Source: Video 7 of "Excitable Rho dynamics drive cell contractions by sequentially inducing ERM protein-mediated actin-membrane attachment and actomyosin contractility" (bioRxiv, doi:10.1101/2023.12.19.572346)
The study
The authors film single, sparsely plated human endothelial cells (HT-HUVEC, hTERT-immortalized umbilical vein cells) whose edges move in and out without directional cues. They use fluorescent reporters to relate the activity of Rho-family GTPases and their effectors to local edge movement.

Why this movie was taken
It is part of the description of Rho activity in unperturbed cells, with no drug added. The cells stably express the RhoB sensor, a FRET probe found mainly at the plasma membrane, and are filmed from early attachment to collagen-coated glass onwards. Left panel ("Membrane"): where the probe is, in grey. Right panel ("Rho sensor"): FRET/CFP ratio, a measure of Rho activity, colour-scaled from 0.7 to 1.3; the colour key is not given, but blue is presumably low and yellow high. Images were taken every 25 s; the printed clock runs from 0 to 54 min. The printed scale bar is 20 µm (the written legend says 25 µm).

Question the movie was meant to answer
Where and when does Rho activity change in the cell, and how does this relate to movements of the cell edge?

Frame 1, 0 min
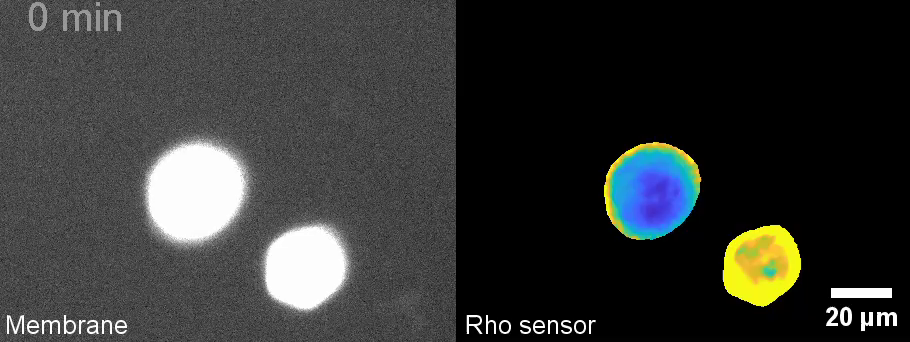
These are two endothelial cells, isolated on collagen and without neighbour junctions or directional cues. In cells like these, integrin binding and Rac- and Arp2/3-driven actin assembly push the edge outward. Rho-GTP acts through ROCK to activate myosin II, raising cortical tension and retracting the edge, and through formins such as mDia to build actin filaments, so active Rho need not always mean retraction. GEFs load Rho with GTP and GAPs switch it off. The membrane-bound RhoB probe reports the local balance between them rather than endogenous Rho itself. The movie asks how this balance changes as the edge moves.

Both cells are still compact and nearly round, with smooth outlines and no visible lamellipodia, as expected soon after attachment, when cortical tension still dominates. They differ in Rho state. The larger cell has a low ratio over its centre and a high ratio in a thin, uneven rim, weakest on the side facing its neighbour. The smaller cell reads high almost throughout, perhaps because it is more contracted and at an earlier stage of spreading. The rim may reflect cortical Rho activity, but rounded cells are thick and ratios at steep edges are unreliable, so spreading will be the better test.

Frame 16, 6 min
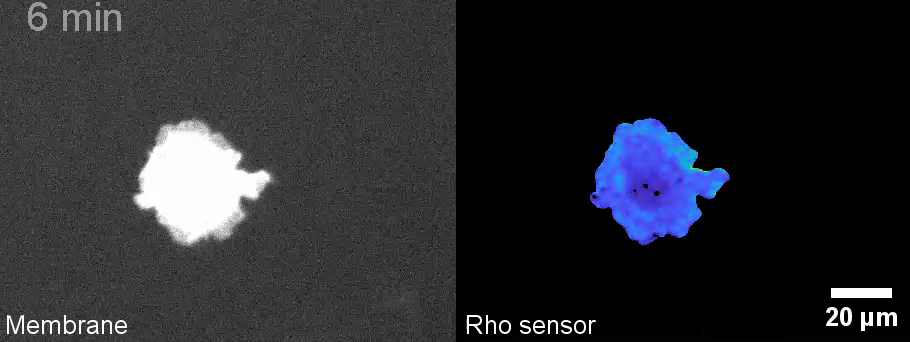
The larger cell switches from rounded to spreading, and its rim of high Rho activity disappears as it does so. It stays smooth until about 3 min, when a first small bump pushes out on the side away from its neighbour. Short protrusions then appear around most of the edge by 5 min, and thin, dimmer sheets and a longer arm by 6 min. The protrusions read low from early on, while the high ratio persists longest on stretches that have not yet advanced, and by 6 min almost the whole cell is low.

In other adherent cells, new integrin contacts transiently suppress RhoA through Src, FAK and p190RhoGAP; something similar probably lowers cortical tension here and lets Rac-driven actin push outward. Flattening also removes the steep edge, so part of the drop could be optical.

The smaller cell stays round and high in Rho as it drifts out of view, so it was probably never firmly attached, rather than merely slower to spread.

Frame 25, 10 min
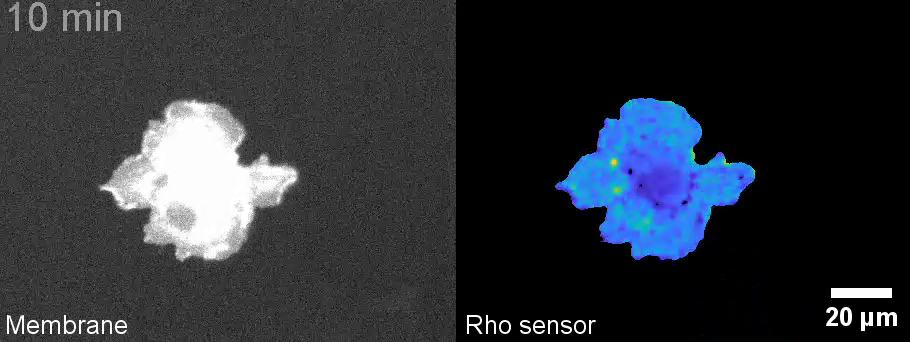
The cell keeps spreading, but in separate sectors rather than as an even disc, and edge advance stays paired with low Rho. The arm widens, the opposite side extends into a broad pointed lobe, mostly from about 8 min, and the sheets between them enlarge. Rac-driven actin assembly is probably thinning these sectors into lamellae, and the bright membrane along some tips at 10 min suggests folding or ruffling. As the cell flattens, a dim oval appears within the bright core from about 8 min, probably the nucleus, which the membrane probe leaves dark.

High Rho persists in the concave corner beside the arm, where a small bump flattens by 7 min and the edge then hardly advances, and intermittently along the adjoining side of the arm. Local actomyosin tension could hold this corner back, although a thin edge band can also be a ratio artefact.

The lamellae now read slightly higher than at 6 min, while the thick centre stays lowest, so Rho may be partly recovering as the cell flattens. Two bright spots at the new lobe's base could be RhoB-probe vesicles, but they are too recent to interpret.

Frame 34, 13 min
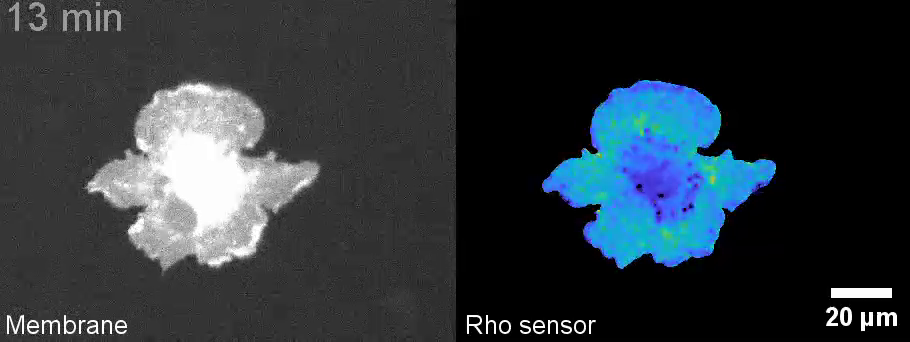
Rho activity partly recovers inside the lamellae while the cell keeps spreading, so low Rho across a whole sector is no longer needed for advance. The rise is gradual and began around 7 min, soon after the early drop. By 12–13 min it stands out, most in patches near the lobes' bases around the thick centre, while much of the advancing margin stays lower. Probably Rac-driven actin still pushes the rim, while Rho behind it begins to build contractile actin through mDia and ROCK and strengthen adhesions. In fibroblasts spreading on fibronectin, RhoA is likewise suppressed transiently after attachment and then reactivated by some integrins [PMC4728310], though thinning could contribute to the rise here.

The bright core shrinks as the cell flattens. The lobe beside the arm is ragged at 11–12 min, then becomes a smooth, broad fan by 13 min. Bright, low-ratio folds come and go at its edge and along the arm, suggesting ruffling, but fast-moving folds can distort the ratio.

The concave corner beside the arm persists although its high-Rho band has faded, which weakens tension as the explanation. The two earlier bright spots vanish by about 12 min, so they were transient.

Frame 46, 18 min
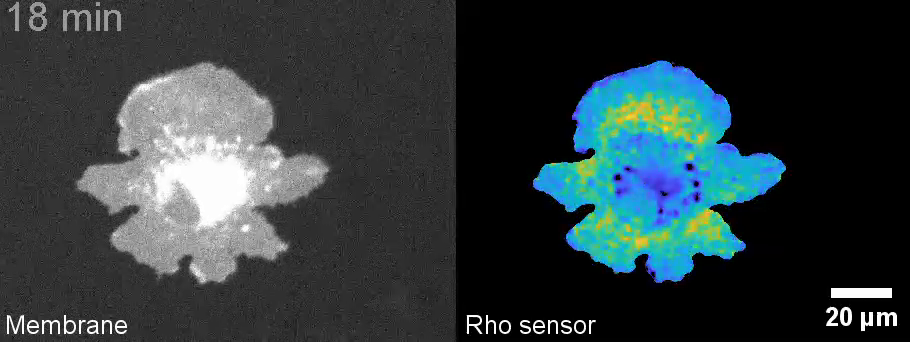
The cell now sorts its Rho activity into zones: a high band forms inside the lamella while the advancing margin stays low. In the fan, scattered high patches at the base at 14–15 min merge into a broad arc by 16 min, which strengthens to 18 min. It lies more than 10 µm behind the tip, which still gains about 6 µm. The lobed margin opposite the fan gains similar patches at 15–17 min, and the pointed lobe's base stays high from 15 min. Thinning alone cannot explain this, since the thin margin stays lower. Rho there is probably building contractile arcs and adhesions through ROCK and mDia, not retracting the edge.

The opposite margin splits into smaller lobes with notches that are not consistently high in Rho.

The nucleus now stands clear beside a shrinking membrane-rich mass, with bright puncta toward the fan. These are plausibly endosomes carrying RhoB probe, since RhoB localizes to endosomes as well as the plasma membrane [PMC5852563]. The low central ratio blamed on thickness may therefore partly reflect inactive probe on internal membranes.

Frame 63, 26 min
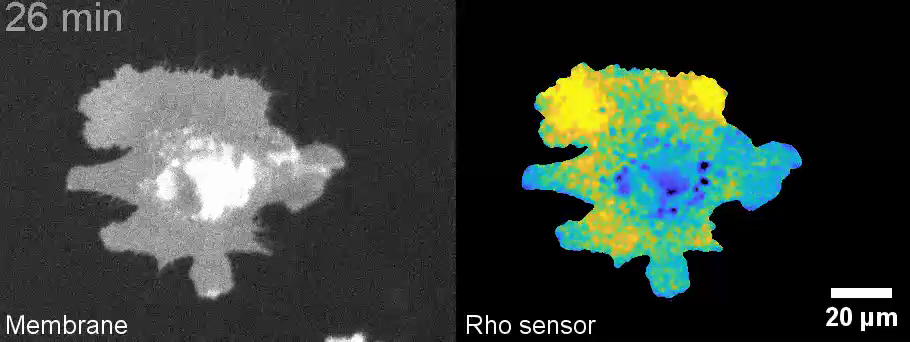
The cell switches part of its fan from protrusion to retraction as high Rho activity spreads from inside the lamella to the margin. The basal band shifts outward through 20–21 min and reaches the front at about 22 min, just as the front stops gaining ground and the smooth edge flattens and notches. By 24 min the middle of the front has drawn back 2–4 µm, leaving thin retraction fibres still anchored to collagen. My reading of the band as non-retracting therefore held only while it stayed behind the edge.

The fan's far flank, beside the pointed lobe that has become a slender second arm, stays low and advances about 6–9 µm to 24 min. Its ratio then jumps at 25–26 min, while the edge is still gaining another 4–6 µm and becoming scalloped, so here Rho comes on in a margin that has not yet reversed. The corner on the first arm's side, high from 24 min, has begun to withdraw, while the ratio between the two falls. Rho probably drives ROCK–myosin contraction here. Because lamellar actin usually flows inward, outward spread suggests local activation, perhaps GEF feedback, rather than transport.

Elsewhere, both arms and one lobe opposite the fan extend slowly with lower-Rho tips, while retraction fibres flank that lobe.

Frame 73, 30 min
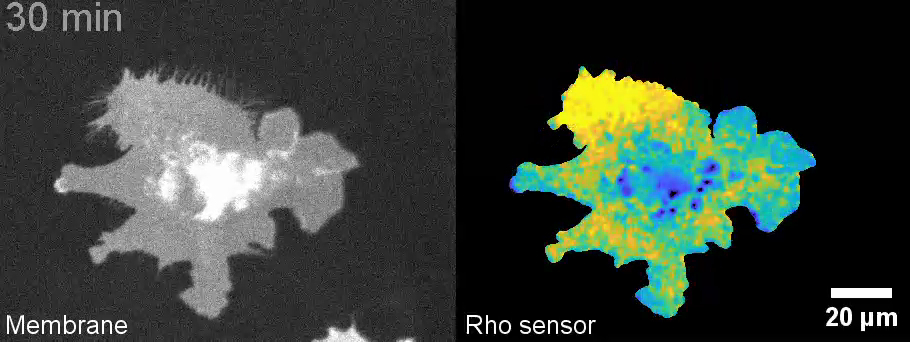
The cell now contracts the fan from both sides while launching new protrusions elsewhere, so opposite Rho states coexist within a few micrometres. The two high-Rho patches join along the front by 28 min. The scalloped flank beside the slender arm, high for nearly 2 min before it turned, withdraws from about 27 min by up to 10 µm. The corner on the first arm's side retreats even further, and both leave fibres still anchored to collagen. The membrane signal is only about 15% brighter where Rho is highest, so thickening alone is a poor explanation for the high ratio. Sustained Rho–ROCK–myosin pulling is more likely, stalled where adhesions hold the front. Behind the retreating corner the ratio falls again, suggesting local inactivation by GAPs.

Right beside that corner, a low-Rho lobe pushes out about 10 µm, mostly by 28 min, probably by Rac-driven actin assembly. A smaller one smooths over a fibre-bearing corner below the first arm, so retracted edge can protrude again. The first arm broadens with a low margin, while high patches gather at its base, as they did in the fan before its retraction.

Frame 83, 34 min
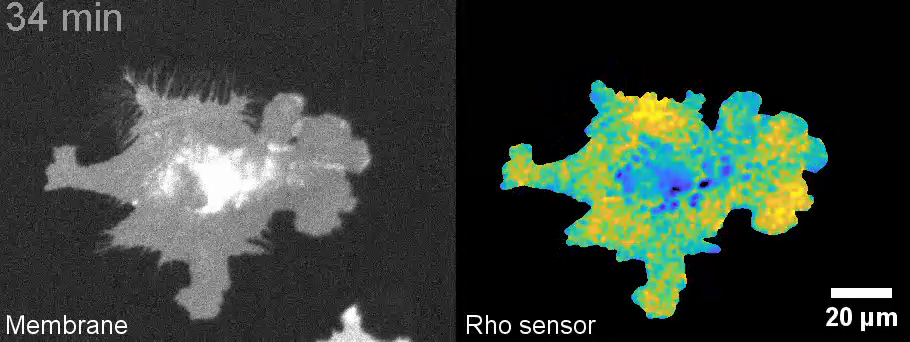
The fan's Rho activity winds down as it contracts, while the broadened arm repeats the sequence seen earlier in the fan. The fan's front draws back a further 4–6 µm and its flank 9–14 µm, and fibres lengthen behind them. The high-Rho zone shrinks to a patch at mid-front, and the fibre-bearing corners now read low. Activity falling as the edge still withdraws suggests that GAPs are switching Rho off, while existing ROCK–myosin tension may keep pulling.

In the broadened arm, high patches extend outward from the base through 31–32 min. The smooth edge breaks into scallops by 33 min, and by 34 min one sector is high up to its margin, with little net retraction yet. This strengthens the idea of an outward-spreading Rho signal that precedes retraction, though the edge changes shape before the strongest rise.

The small lobe between them stays mostly low and advances about 3 µm. High-Rho corners at the margin opposite the fan withdraw into fibres, and the slender arm's tip begins to read high.

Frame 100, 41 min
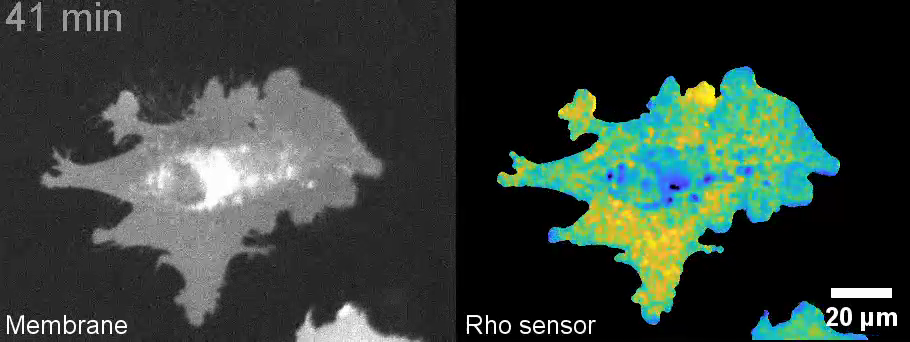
The cell resets its two contracted sectors: Rho activity falls and broad protrusion resumes. The broadened arm stays strongly high through 35–37 min. Its far-side sector draws back about 5 µm while high and nearly as far again as its ratio falls by 40 min, while a narrow, lower-Rho spur in the middle of the arm still lengthens. Inactivation by GAPs probably relieves myosin contraction, letting Rac-driven actin assembly take over. By 40 min a mostly low-Rho lamella fills the notch between the arm and the small lobe. That lobe reads high at 35–38 min and narrows to a cone, but its tip does not withdraw, so a Rho rise does not commit an edge to retraction. The bright membrane seam at its base, gone by 41 min, may be a fold where the sheets meet.

The fan loses its high patch by about 37 min, yet its middle front withdraws another 7–10 µm by 41 min, while low-Rho lobes grow back over the fibres at its corners. One corner lobe emerges low, then turns high as it shrinks to a stalked knob; another small lobe is high without retracting. The slender arm's tip turns high at 35–36 min and shrivels into forked spikes by 38 min, its ratio falling by 39–40 min. The lobe opposite the fan becomes high along its length, yet only its tip narrows, perhaps because adhesions resist tension.

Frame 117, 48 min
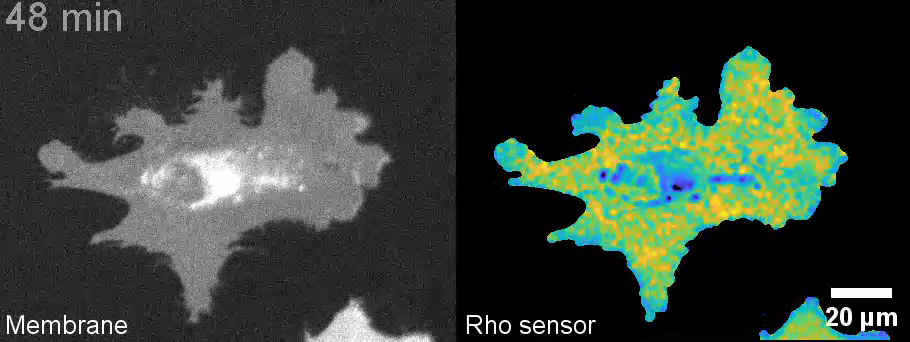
The cell turns its new protrusions over quickly as Rho activity recovers modestly across the lamella from its dip at about 40 min, leaving low ratios mainly at growing tips and the centre. The lamella that filled the notch beside the broadened arm bulges smoothly until about 45 min, then breaks into low-Rho lobes as a high zone spreads from inside to the notches between them by 47–48 min. The arm's far side smooths and advances to about 45 min, becomes high at its edge by 46–47 min, and draws back about 4 µm locally. This outward-then-back cycle again fits local Rho–ROCK–myosin activation behind Rac-driven protrusion.

The small high-Rho lobe I described as not retracting was only delayed: it is gone by 44 min. Its neighbour turns high at 44–46 min, then shrivels into spikes. The stalked knob loses Rho activity and regrows as a low lobe, as does the tip of the slender arm, probably after GAPs relieve tension. Yet the elongating lobe still gains about 6 µm with a high-Rho body behind a lower tip, so position relative to the tip matters more than Rho level alone.

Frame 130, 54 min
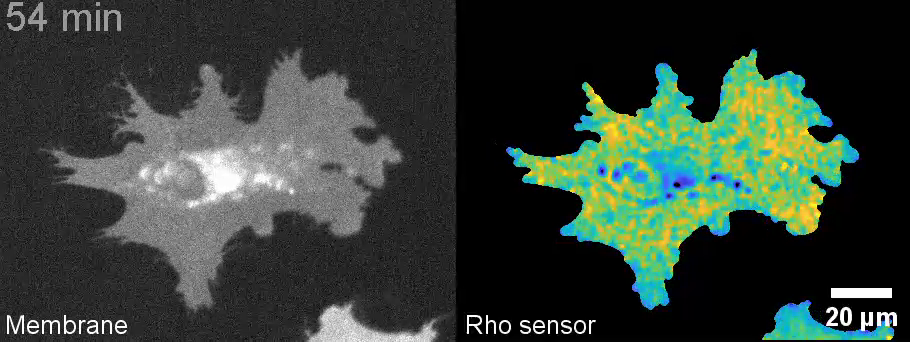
The cell ends the movie still recycling its edge, and two lobes now show a clear order: Rho rises through a tip, then the tip collapses. The elongating lobe gains slightly to about 50 min, turns high to its edge at 50–51 min, then narrows to an anchored spike as its ratio falls. The slender arm's tip is high from about 50 to 52 min, then shrivels back 5–6 µm and leaves fibres. My tip-position rule therefore holds only until Rho reaches the tip. ROCK–myosin tension probably outlasts the Rho pulse.

Retraction does not always need a preceding rise: the former stalked knob, regrown as a low lobe, withers into spikes while mostly low, and its base turns high only at 53–54 min. Lost protrusive actin or weak adhesion could suffice there.

Beside it, the spiky lobe regrows about 5 µm with low Rho, and another low lobe swells beside the elongating one. The broadened arm's far corner turns high from 52 min and scallops, with little net withdrawal, while a cleft opens nearby. These local cycles, out of phase, have by now shifted the centre of the cell's outline about 13 µm toward the broadened arm since 26 min, but the nucleus has moved only a few micrometres, so this is reshaping more than migration.

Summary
Endothelial cells probably move their edge by balancing Rac-driven actin assembly, which pushes it out, against Rho–ROCK–myosin tension, which pulls it in; the probe shows only the Rho side. At 0 min two cells are round. One stays round and leaves view. The other has a high-Rho rim that disappears as it spreads from about 3 to 6 min, perhaps partly because flattening removes an optical edge effect. Lobes and arms then extend, and Rho activity gradually recovers inside them from about 7 min. In the fan, a high band forms behind the still-advancing margin by 18 min and reaches the front at about 22 min. Most of the fan has turned to retraction by 27 min, drawing back over anchored fibres. Its activity winds down by about 37 min, but its middle front recedes until about 41 min. The broadened arm follows from about 30 min. Low-Rho lobes regrow over retracted ground by 41 min. By 54 min many small edge sectors cycle out of phase. The outline has shifted about 13 µm toward the broadened arm since 26 min, while the nucleus has moved only a few micrometres.

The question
The movie answers well for this one cell. Across the edge from about 19 to 50 min, faster advance goes with lower local Rho and faster retraction with higher Rho (correlation about −0.5). Rho changes precede the matching edge movement slightly, by less than a minute on average. Rho rises first inside the lamella (18 min) and reaches the margin around the time advance gives way to retraction. One flank turned high while still advancing and reversed nearly 2 min later (25–27 min). Activity falls late in retraction or before renewed protrusion (34, 41 min). This fits spreading fibrosarcoma cells on collagen, where high RhoA also preceded retraction [PMC8942371]. The link is not strict: one lobe stayed high at 35–38 min without its tip withdrawing, another advanced with a high-Rho body, and a former knob withered while mostly low (54 min). With one cell and no perturbation, causation is untested here.

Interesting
1. High Rho spreads from lamella base to margin before retraction, against the usual inward actin flow. This could mean self-amplifying activation: in other cells, active Rho recruits GEF-H1, which activates more Rho, while myosin feeds back negatively [PMC7710677]. I am moderately sure of the pattern, seen in two sectors, and unsure of the cause. Imaging with an actin marker, then GEF depletion or local photoactivation, would test it.

2. Edges keep withdrawing after Rho falls. The fan's middle front lost another 7–10 µm from 34 to 41 min, mostly with its ratio back near or below the cell average, and the former knob shrank while mostly low. Myosin tension may outlast Rho, or protrusive actin may simply fail. I am fairly sure of the timing, less of the explanation. Imaging the probe with myosin II, and adding ROCK inhibitor during late retraction, would separate these.

3. The lamellar ratio climbs from about 7 to 26 min, then levels off with a small dip near 40 min. Spread area levels off at about the same time, so the rise may reflect adhesions maturing or merely the cell thinning. Bleaching is less likely, because the membrane signal keeps fading after the ratio stops rising. My confidence in the cause is low to moderate. A Rho-insensitive control probe filmed through spreading would tell.

